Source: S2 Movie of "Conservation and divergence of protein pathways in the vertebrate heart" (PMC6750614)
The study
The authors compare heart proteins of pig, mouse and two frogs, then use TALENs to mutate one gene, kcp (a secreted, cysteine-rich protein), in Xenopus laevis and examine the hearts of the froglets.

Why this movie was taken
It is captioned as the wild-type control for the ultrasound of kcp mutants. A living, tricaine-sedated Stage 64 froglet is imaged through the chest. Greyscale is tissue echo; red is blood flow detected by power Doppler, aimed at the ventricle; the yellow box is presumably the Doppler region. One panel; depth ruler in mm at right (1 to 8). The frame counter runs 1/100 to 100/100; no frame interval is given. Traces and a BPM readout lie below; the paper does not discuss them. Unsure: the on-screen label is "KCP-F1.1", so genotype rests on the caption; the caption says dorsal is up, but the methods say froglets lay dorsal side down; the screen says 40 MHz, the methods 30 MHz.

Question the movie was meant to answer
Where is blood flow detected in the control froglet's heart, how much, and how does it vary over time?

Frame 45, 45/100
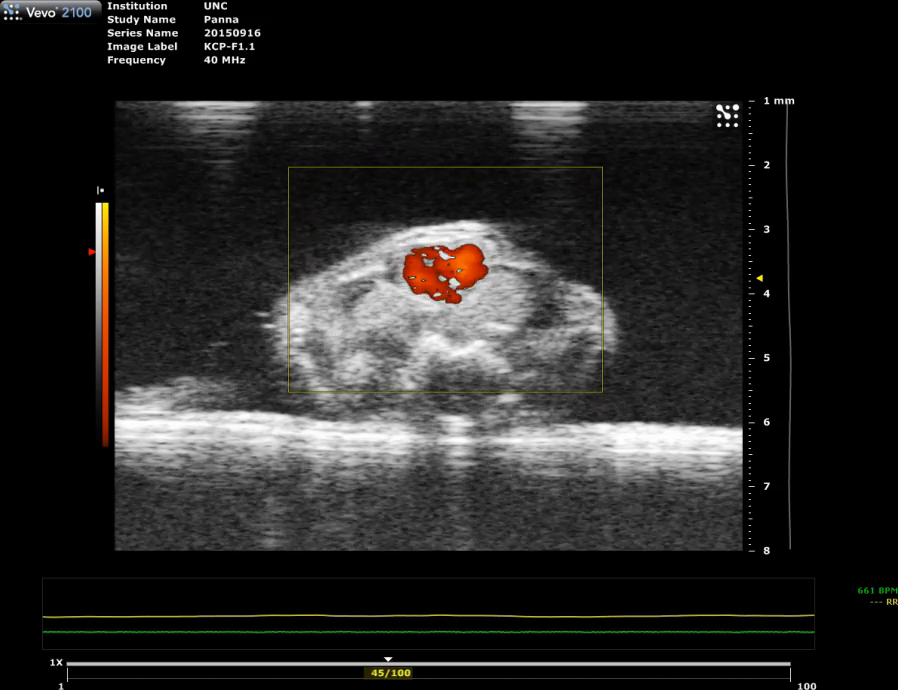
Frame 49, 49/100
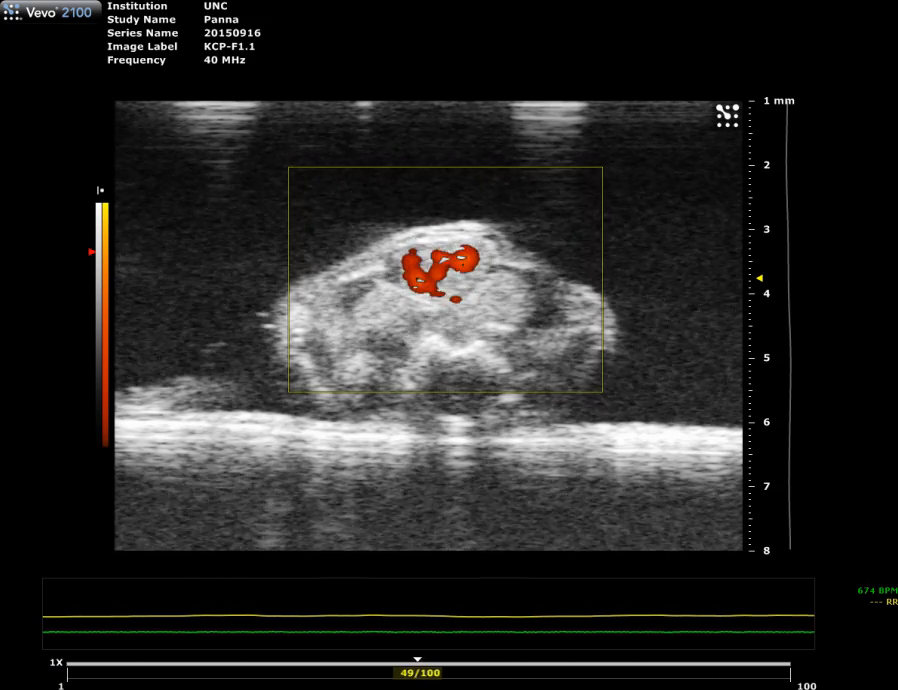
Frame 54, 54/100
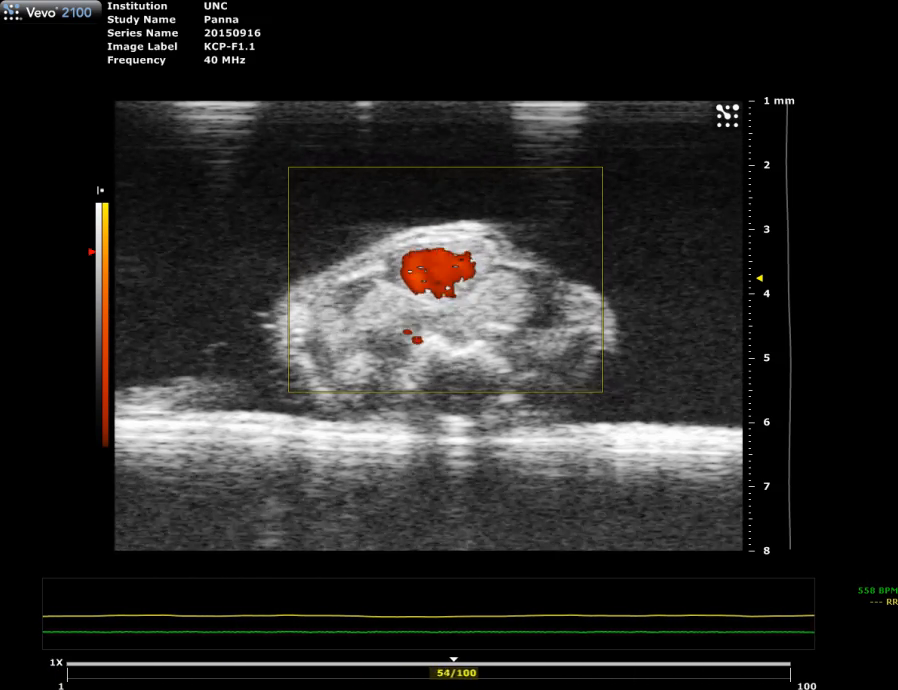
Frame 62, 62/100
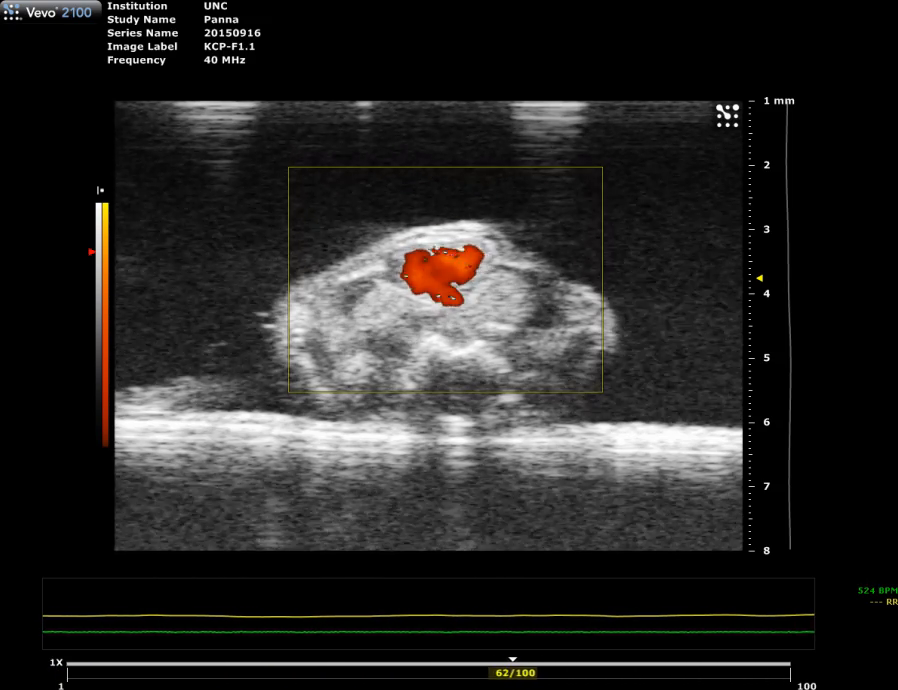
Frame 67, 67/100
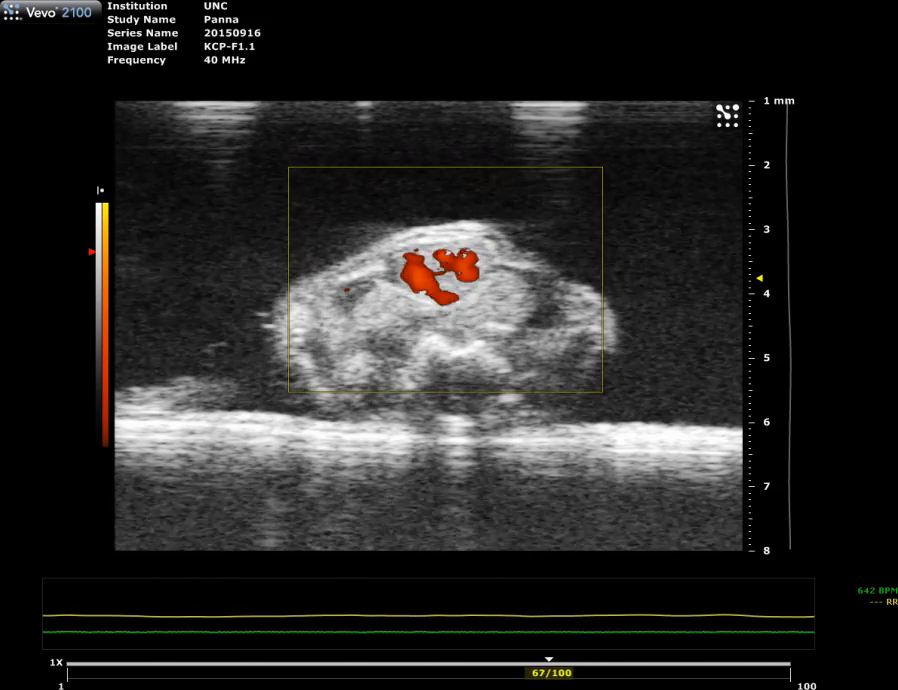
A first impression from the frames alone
The lobe's pre-silence surge is strong in the two beats after the long gap, then modest in the next two. Frames show: after the missing silence, flow area is broadest near frame 44 and the lobe has a clear peak near 45-48. It is strong again near 62-65, modest at 79-82 and weak at 96-100. The silence after the first surge is also the deepest noted (about 44% of preceding area). The surge before the first silence, ahead of the gap, is modest. Established: a longer filling interval can strengthen the next ejection (Frank-Starling response), and post-pause force changes can carry over beats. Inference: the sequence looks like an enlarged beat after a pause, followed by decay. That would support a real lost ejection rather than mere masking. With so few beats, a drift of the imaging plane, body posture or Doppler angle after the movement could give the same trend.

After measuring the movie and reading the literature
Bigger heart flow surge after a skipped beat
In one sedated froglet, after one expected emptying of the heart failed to appear, the next surge of blood signal in one part of the heart was about one and a half times its usual size, the following surge was still about a fifth larger, and by the third it was back to normal.

This rests on one pause in one animal, without flow direction, stroke volume or a usable ECG.

The froglet's heart empties, as judged by shrinkage of the red patch, at frames 17, 49, 68 and 85; the emptying due near 33 does not happen. Does the heart then show the mark of a long pause, a bigger next beat?

In the lobe on the image right, each cycle has an early peak as flow returns and a late surge just before emptying. The late surge reaches 54 before the gap, is missing near frame 29, then reaches 80, 64, 52 and 49. Averaged over five frames, the first surge after the gap is 1.50 times and the second 1.23 times the mean of the pre-gap and last two surges, which vary by 4%; for the entire lobe it is 1.70 and 1.20. The first reader's sequence is right, but the last two surges are simply normal, and the first silence afterwards is not deeper in total area. Steady beats in two mutant movies scatter by 4-7%.

A drift is unlikely: the crescent does not decline with the lobe and the body moves 0.1 px or less. The lobe's centre of signal does sit about 4 px further right at the first surge, yet tissue touching the heart moves 0.14 px or less, and the brightest patch, wherever it lies, gives the same 1.45 and 1.22. Out-of-plane movement of the heart after the twitch at frames 29-32 remains the main rival.

Greyscale tissue motion, independent of Doppler colour, peaks after each true emptying and is weaker at the missing one in 50 of 50 tiles: the contraction was probably absent, not hidden. Motion after the next two beats is somewhat larger, but with overlapping intervals and no first-to-second decline, so it does not prove the decay.

Other results go against a simple stronger ejection. Whole-image signal rises only 10%. In the first silence after the gap the crescent and tail are emptiest, but the lobe keeps the most signal. The crescent half is 1.28 times brighter than usual within the gap.

Post-pause potentiation after a dropped ejection is still the best reading, at about even odds. The surge returns after two normal intervals, and an early lobe peak appears on schedule at frame 38, hinting that filling carried on. Stretch and calcium mechanisms are untested.

The passages and figure read report no rhythm or per-beat flow. The nearest paper opened models the same course after premature beats. What is left is one tidy example of a classical effect in an unusual setting.

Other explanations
1. Heart or section shifted locally after the twitch at frames 29-32, then relaxed back (about 28%). For: a real roof twitch (roof change 4.7-8.9 vs about 2); lobe up while crescent down; lobe power centroid about 4 px to the right at post1, 1-2 px at post2, back by post3. Against: body regions move 0.1 px or less; strips touching the heart move 0.14 px or less at matched surges; static tissue correlates 0.984-0.990 between matched beats with no step that returns; a position-free patch gives the same ratios (1.45, 1.22); the lobe core is ordinary (46-50) at frames 26-36 and brightens only at the surge. Out-of-plane movement of the heart alone is not excluded.
2. Red-cell echogenicity: slow flow in the gap raises aggregation and power per cell (about 9%). For: crescent brightness is highest in the gap, frames 33-34 (0.49). Against: lobe core is not raised then. No test available.
3. Chance or frame sampling (about 8%). For: one pause; in S3 single-frame peaks alternate 107/83 although 5-frame means hardly differ. Against: 5-frame means here give 1.5-1.7x against 4-7% scatter.
4. Global gain or steady drift (about 2%). Against: crescent not parallel, pre equals late beats; stage signal flat.
5. The lobe surge is late (atrial) filling, not ejection, so the trend is altered inflow (about 3%). Direction is not available; the surge directly precedes each silence.

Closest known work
Nearest opened: PMC13526725 (passages), a computational study of post-extrasystolic potentiation. Same: filling rises in the pause, the next beat is enhanced, later beats return gradually to baseline. Differs: canine-calibrated model, premature beat rather than a dropped one, pressure rather than Doppler.
PMC3517855 (opened, a check, passages): Frank-Starling simulation of a frog-type one-atrium one-ventricle heart. Same: more preload, much more stroke volume. Differs: steady state, no pause.
PMC4077833 (opened): tricaine in Xenopus tadpoles; no match for heart rate, cardiac or arrhythmia.
PMC5278526 (snippet only, a check, not opened): zebrafish echocardiography and anaesthetic effects.
Left as new: only the setting, one in vivo ultrasound example in a froglet. Ten searches found no such record in a frog, but the search covers titles and abstracts of open papers only. The effect itself is textbook physiology (established knowledge).

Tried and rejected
Three-channel colour-bar inversion gave wrong values at the dark rim; replaced by median-filtered green inside the mask. First crop of the BPM readout missed the number; repeated in a check. Silence depth as evidence of stronger emptying: rejected in total area, mixed by region. Single-frame peak heights: replaced by 5-frame means after S3 showed a two-beat alternation that nearly vanishes on averaging. Tissue motion as independent proof of the decay: rejected, post1 and post2 do not differ. In-plane shift as the cause: tested and not supported. Frame 100 repeats frame 99 (difference 0.0).

